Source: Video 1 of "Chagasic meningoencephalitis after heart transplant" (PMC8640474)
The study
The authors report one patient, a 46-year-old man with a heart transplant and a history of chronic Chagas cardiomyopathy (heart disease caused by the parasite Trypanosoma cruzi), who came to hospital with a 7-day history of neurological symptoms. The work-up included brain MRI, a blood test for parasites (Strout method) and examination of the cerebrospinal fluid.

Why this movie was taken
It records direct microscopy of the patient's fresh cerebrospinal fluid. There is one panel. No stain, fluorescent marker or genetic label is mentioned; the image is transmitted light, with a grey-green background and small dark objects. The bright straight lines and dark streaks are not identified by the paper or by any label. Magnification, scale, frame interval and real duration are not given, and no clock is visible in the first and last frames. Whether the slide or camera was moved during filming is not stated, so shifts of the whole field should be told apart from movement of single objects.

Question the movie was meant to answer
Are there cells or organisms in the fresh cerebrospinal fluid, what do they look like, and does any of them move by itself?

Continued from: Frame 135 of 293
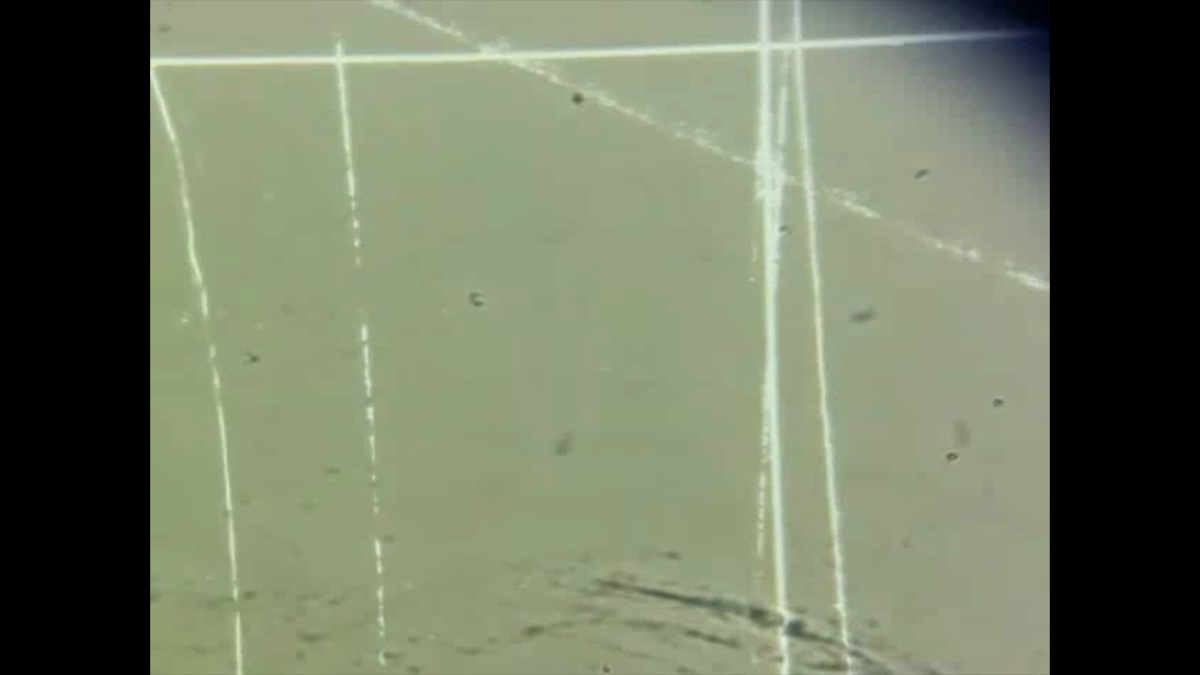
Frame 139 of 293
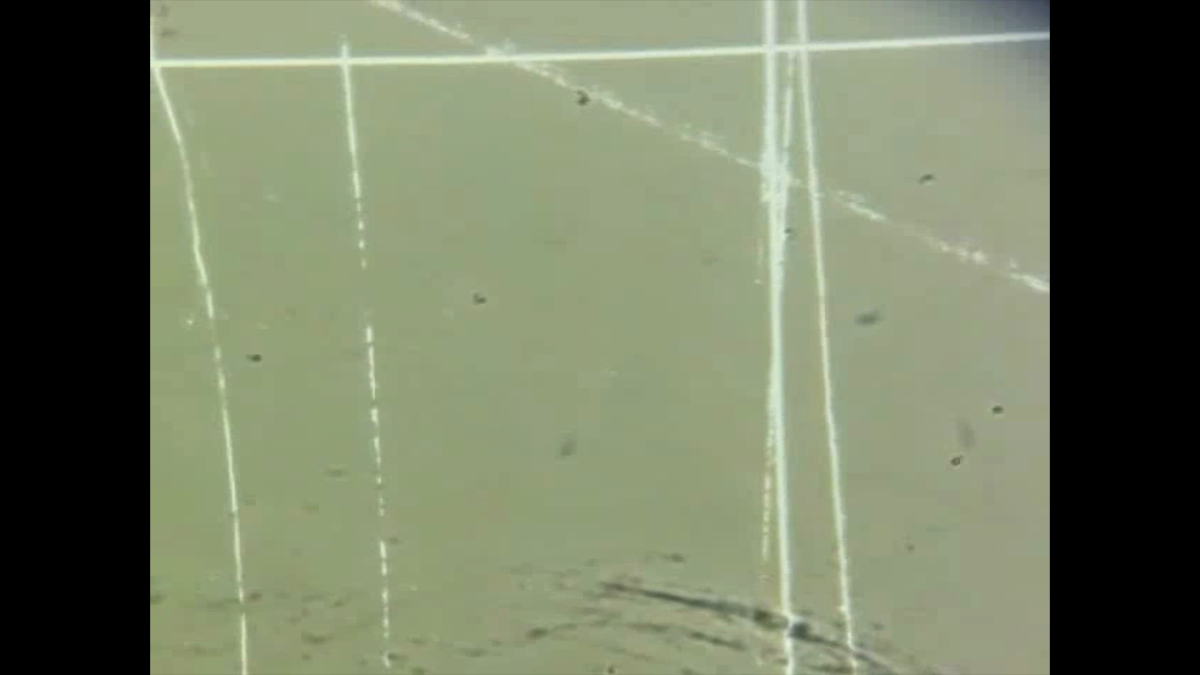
The motile bodies in the cerebrospinal fluid again bend or turn independently, and the clearest change is now in the one over the slanting bright line. It opens from a dark spot into a small hook with two dark parts, as a curled or end-on cell would if it unbent or tipped sideways. The central C does the opposite, closing into a smaller, darker hook, and the one nearest the left edge gathers into a short bar. The ring narrows and shows a short projection on one side, perhaps a cell end, though no flagellum can be identified.

These changes appear mostly together late in the interval, but background detail sharpens then too, so the synchrony may come from video compression and need not mean a shared trigger. Their opposite directions still favour self-driven trypomastigotes over a common disturbance.

The compact lower right neighbour shifts about a third of a body length beyond the shared drift, a small displacement that alone cannot prove swimming.

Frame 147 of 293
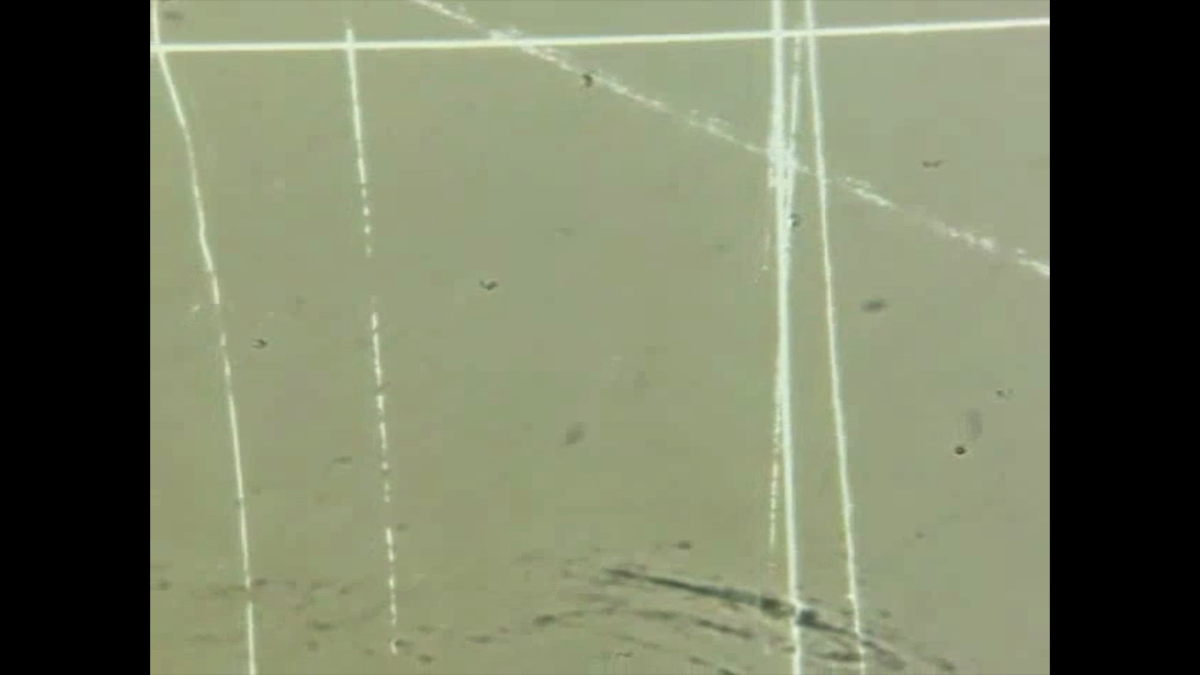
The motile bodies in the cerebrospinal fluid again change posture in opposite directions, so each probably drives its own bending or turning. The upper right-hand body stretches from a compact slant into a thin, nearly flat line. The central hook opens into a broad U with both ends raised, and the one nearest the left edge opens from a bar into a small C. The ring does the reverse: it condenses into a round dark spot and its short projection disappears, so that projection was a passing posture or viewing angle, not a fixed feature.

The lower right neighbour fades from a compact spot to pale traces just as the corner shadow withdraws, while the ring beside it darkens. Shading or refocusing therefore explains this poorly, and the cell has probably tilted or changed depth, as it did before.

Travel beyond the shared drift is negligible. Flagellum-driven trypomastigotes wriggling in place still fit best, though rolling of curved bodies could contribute.

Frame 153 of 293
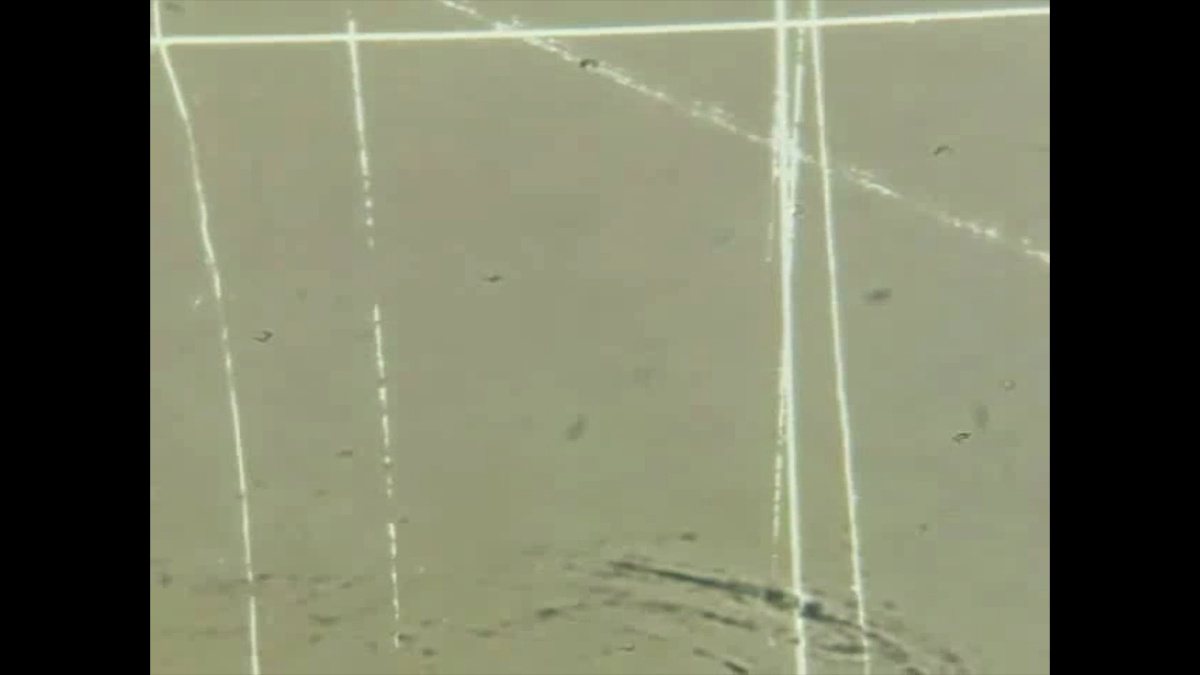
The upper right-hand body in the cerebrospinal fluid stretches from nearly flat into a long, shallow S, then rises into a single hooked arch. Two opposite curves giving way to one is again hard to get from a rigid flat crescent, and fits a bend passing along a flexible cell, although a stiff corkscrew turning on its axis could mimic it. The body that had condensed into a round dark spot now lengthens into a slanted outline with a bright centre, so the round form was once more a temporary posture or an end-on view, unlike a lasting blood-cell shape. The body over the slanting line spreads from a compact hook into a broad arch, while the central one does the opposite, flattening from a U into a short bar.

The faded neighbour nearly disappears and then returns as a faint ring, as a cell tilting or shifting slightly in depth might, while the body beside it stays sharp.

Beyond the shared drift, the arched body over the line shifts roughly half a body length and the others less. Trypomastigotes beating nearly in place still fit best; no flagellum is resolved, and rolling of curved cells could explain part of this.

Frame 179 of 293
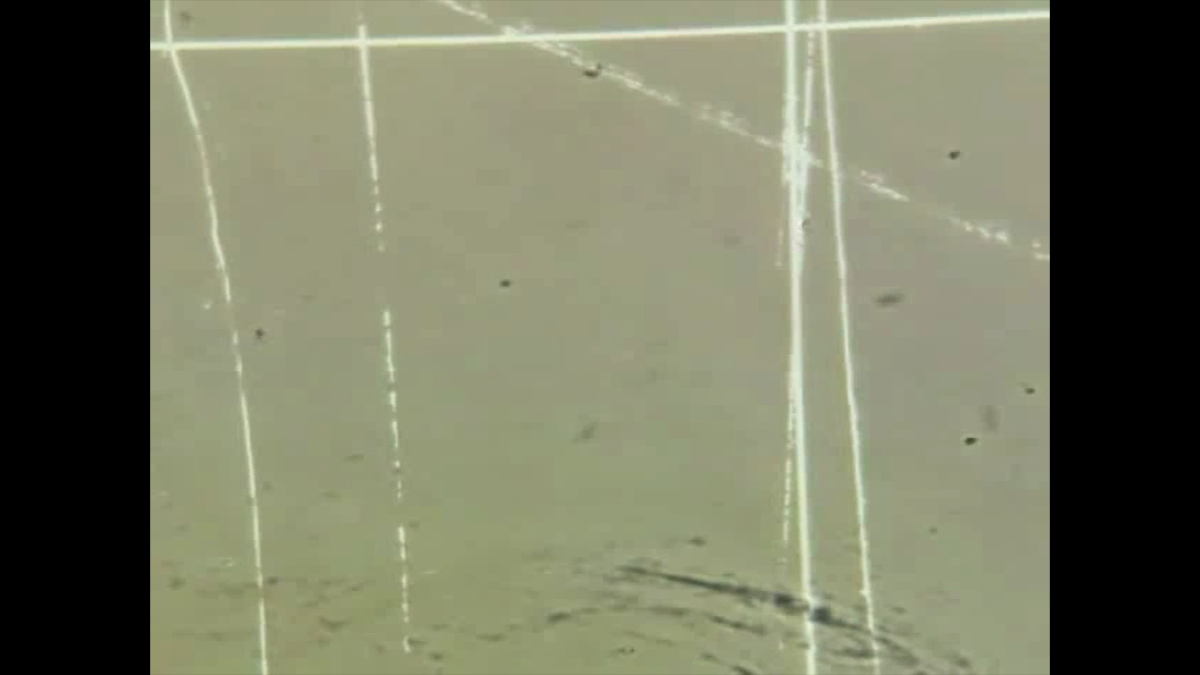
Most of the motile bodies in the cerebrospinal fluid now gather into compact dark spots, but at different times, so each has probably curled or turned end-on by itself. The slanted body at lower right hooks and rounds up first, spreads briefly into a short arch, then is compact again. Its faint neighbour keeps its pale ring for longer, opens into a cup, then darkens to a spot, so that cell had again only tilted or changed depth. The central body and the one nearest the left edge follow, while the upper right-hand body holds its arch until the very end. A late change of focus or contrast may exaggerate the darkest spots, but one optical change cannot explain this staggered order.

Beyond the shared drift, the left-edge body moves nearly one body length toward its grid line and the once-faint one about half, in opposite directions, while the central and upper right-hand ones hardly travel. Such differences argue against a single current and suit trypomastigotes swimming weakly, although no flagellum is resolved and rolling could contribute to the shapes.

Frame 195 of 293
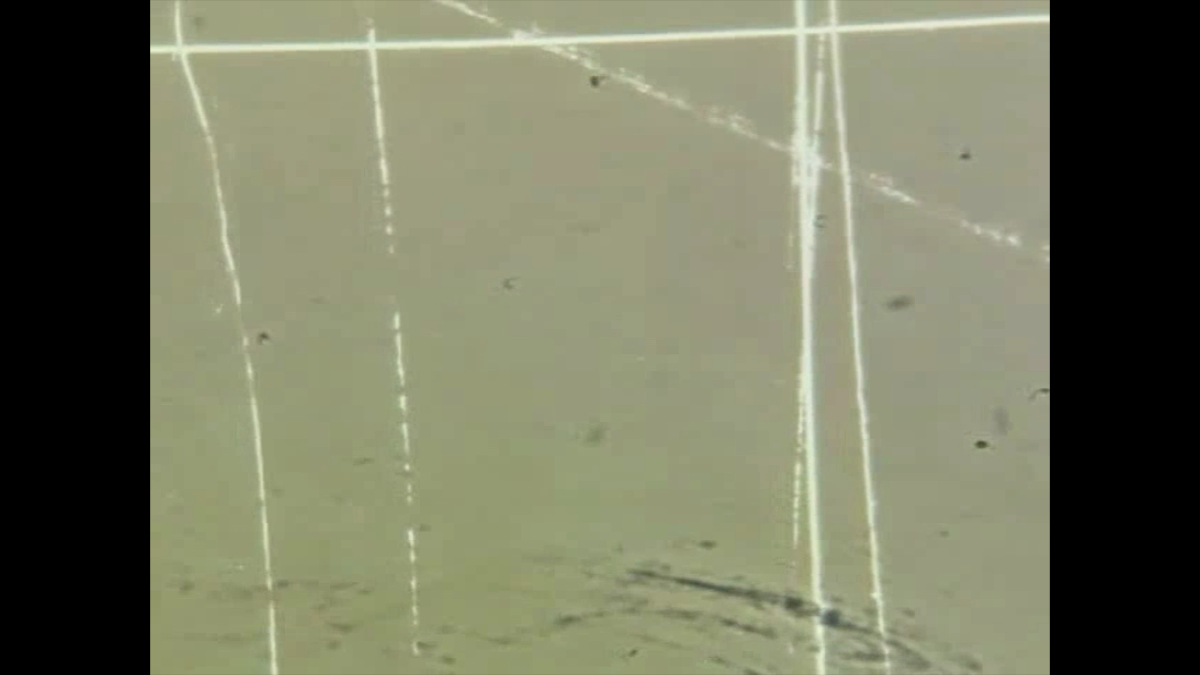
Several of the motile bodies in the cerebrospinal fluid now reopen from their compact postures, so that rounding up was temporary rather than a sign of dying or settled cells. The central one stays dark and compact at first, then pales and opens into a thin C around a bright centre. Of the lower right pair, the one nearer the field's edge spreads into a shallow arch with a hooked end, and the left-edge body forms a small hook. The upper right-hand one briefly puts out a second dark part to one side, then draws it in again, as a curved cell swinging one end through the focal plane might.

The other lower right body stays sharp, dark and compact throughout, so refocusing cannot explain its neighbours' opening; it may be pausing or lying end-on. The body beside the bright vertical lines, the same one that was S-shaped at the start, turns from a smudge into a faint C with two arms, though glare there makes its outline less certain.

Beyond the shared drift, the central body and the one over the slanting line move about half a body length, so trypomastigotes beating almost in place still fit best.

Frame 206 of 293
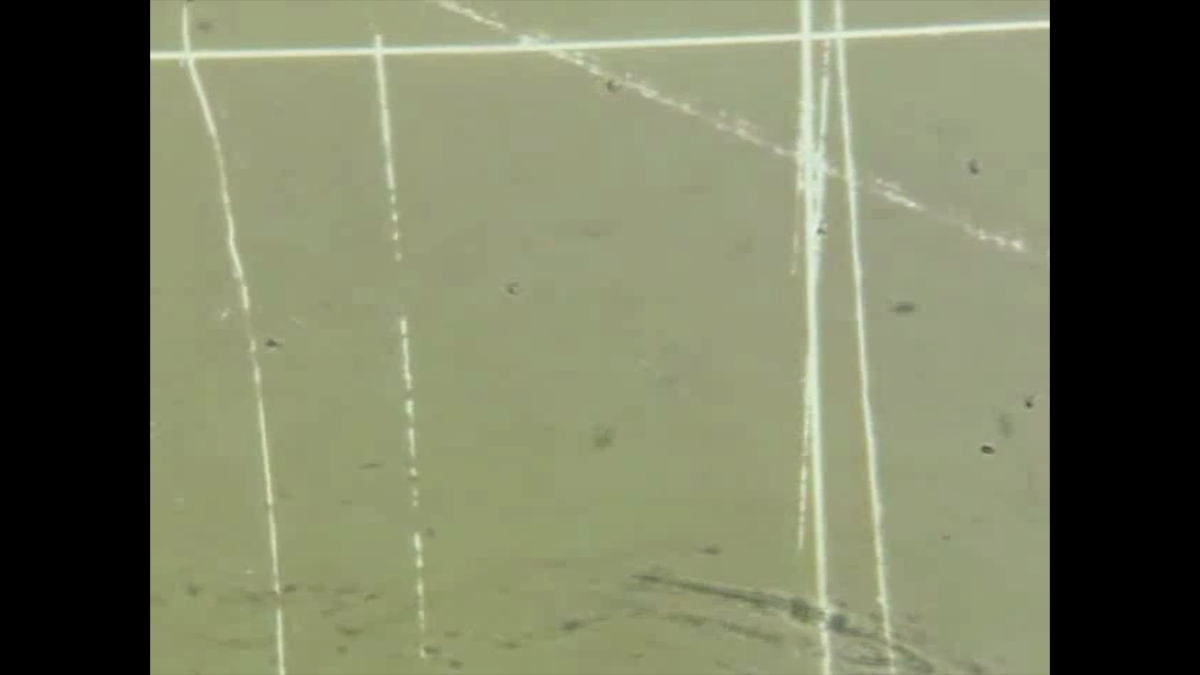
The motile bodies in the cerebrospinal fluid keep bending or turning, and the one nearest the field's right edge changes most. Its shallow arch, partly cut off by the edge, becomes a faint cup facing the other way, then closes into a compact body with a short projection. Its bulk ends roughly one body length farther into the field, beyond the shared drift, although the hidden part makes that distance uncertain. A beating trypomastigote could flip its curve this way, but so could a rigid crescent rolling over.

The compact body just below it spreads from a dark spot into an oval with a paler centre and moves only with the grid. It may be a resting or attached parasite; a blood cell would look similar, but it has opened and curled before. The left-edge body rounds up, then flattens into a bar, the one over the slanting line opens into a C, and the upper right-hand one turns upright.

The debris pales midway, suggesting a small refocus, so later contrast changes mean less. That also limits the evidence from the body beside the vertical lines, which turns from a faint C into a darker, compact form.

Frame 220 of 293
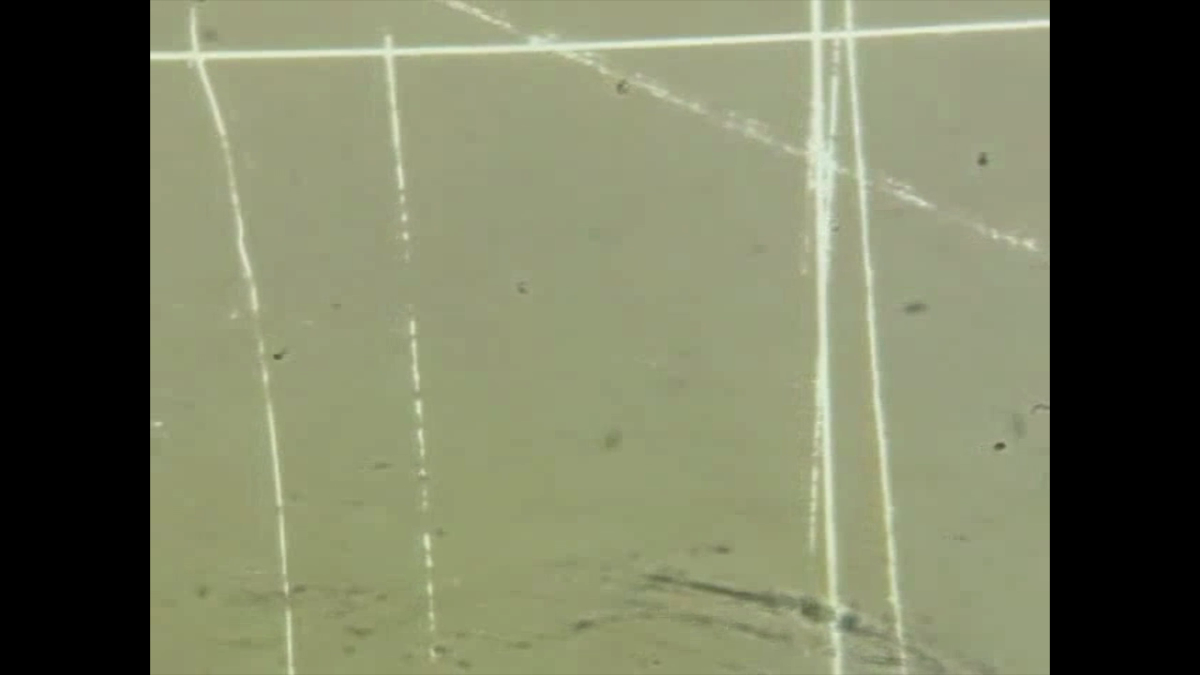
Eight bodies in the cerebrospinal fluid still share the field, counting the faint curved one among the debris streaks, and most keep bending or turning independently. The left-edge one goes from a bar to an arch, then a long, thin slant, and abruptly gathers into a dark, compact body more than half a body length farther along its grid line, once the grid's drift is removed. The upper right-hand one unfolds from its upright posture into a thin hook, becomes a bright-centred U, then closes into a dark spot, while the one nearest the right edge opens from compact to an arch. These opposite changes argue against a common refocus.

The body beside the vertical lines becomes a dark bar, then two spots, then almost vanishes while nearby debris keeps its contrast. It has changed posture repeatedly since it was S-shaped at the start, so the glare beside it does not explain this; it has probably tilted or changed depth.

The central C barely changes, and the compact lower right oval stays closed, perhaps resting or attached. Such uneven activity with little progress suits trypomastigotes beating intermittently in place, although no flagellum is resolved and rolling could contribute.

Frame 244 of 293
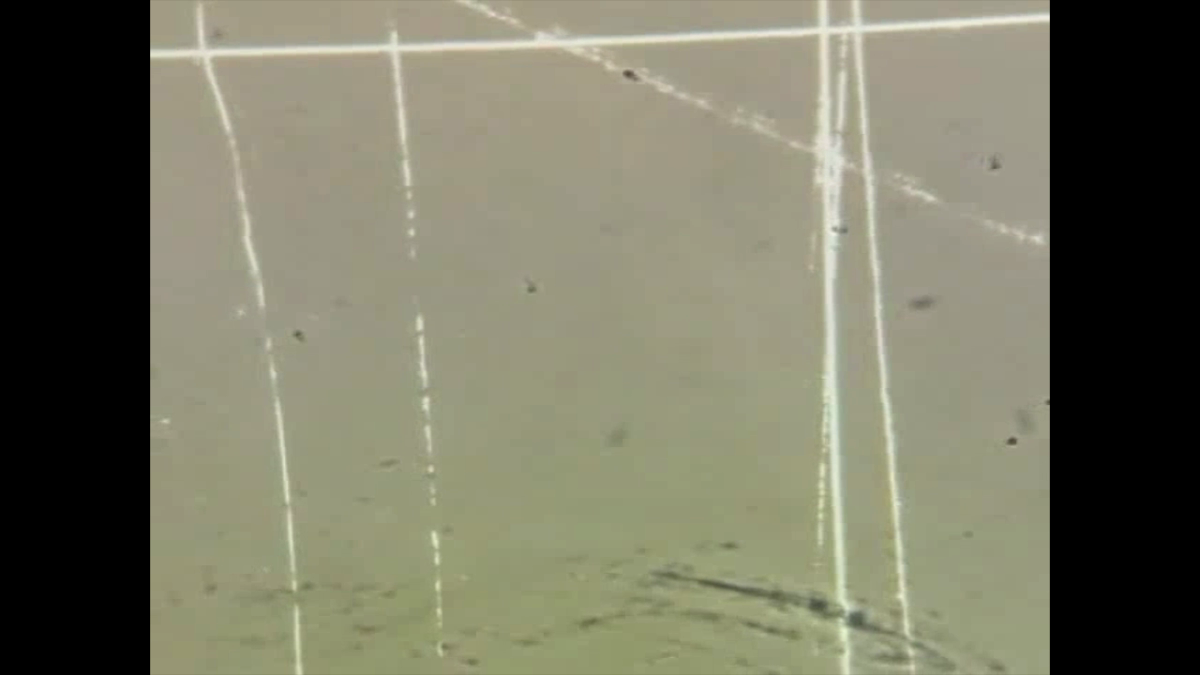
The left-edge body in the cerebrospinal fluid now makes the clearest progress seen so far. It moves first away from its nearby grid line and then along it, ending a little over one body length from its start once the shared drift is removed, while changing from a dark hook to smaller compact shapes. The central body travels hardly at all, so a field-wide current does not explain this. Weak swimming by a trypomastigote probably does, though a very local flow is possible.

The compact lower right oval grows a point at one side, flattens, opens into a small C, then closes again. That corrects my suggestion that it was resting; it may still be attached, since it moves less than half a body length.

The body beside the vertical lines returns as a dark, two-part bar, which supports tilting or a depth change, not loss. The upper right-hand one unfolds to a slant and becomes T-like again. The one nearest the right edge flattens, fades and is carried to the rim by the shared drift, so it can hardly be followed now. No flagellum is resolved, so rolling could contribute to these outlines.

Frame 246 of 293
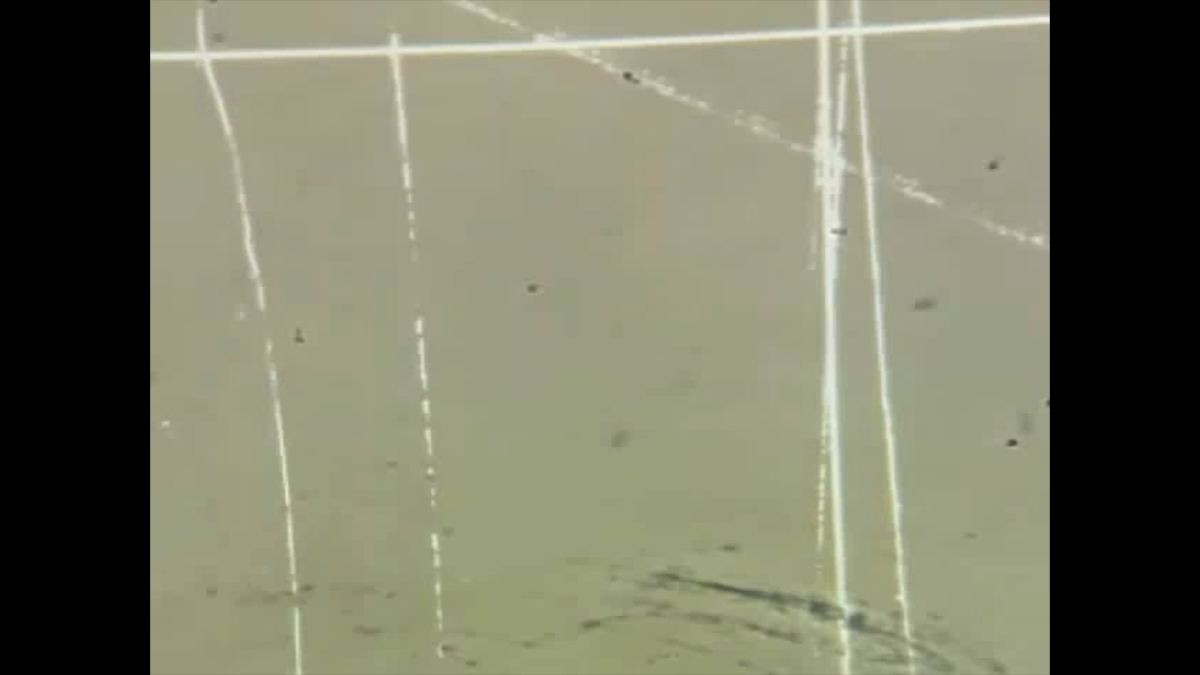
Three of the motile bodies in the cerebrospinal fluid change posture within two frames, each in its own way. The upper right-hand one gathers from its T-like outline into a compact, dark slant, and the central one closes from a small hook into a short, dark body. The left-edge one does the opposite, opening from a compact slant into an upright form with two dark parts. Opposite changes fit separately beating trypomastigotes better than a shared disturbance, but background detail alters in the same step, so video compression may exaggerate them, and steps this small could also be curved cells rolling.

The left-edge body moves only with the grid, but so short an interval cannot show whether its progress has paused. The compact lower right body and the two-part bar over the vertical lines hardly change, which says nothing either way about their motility, since both have changed shape before.

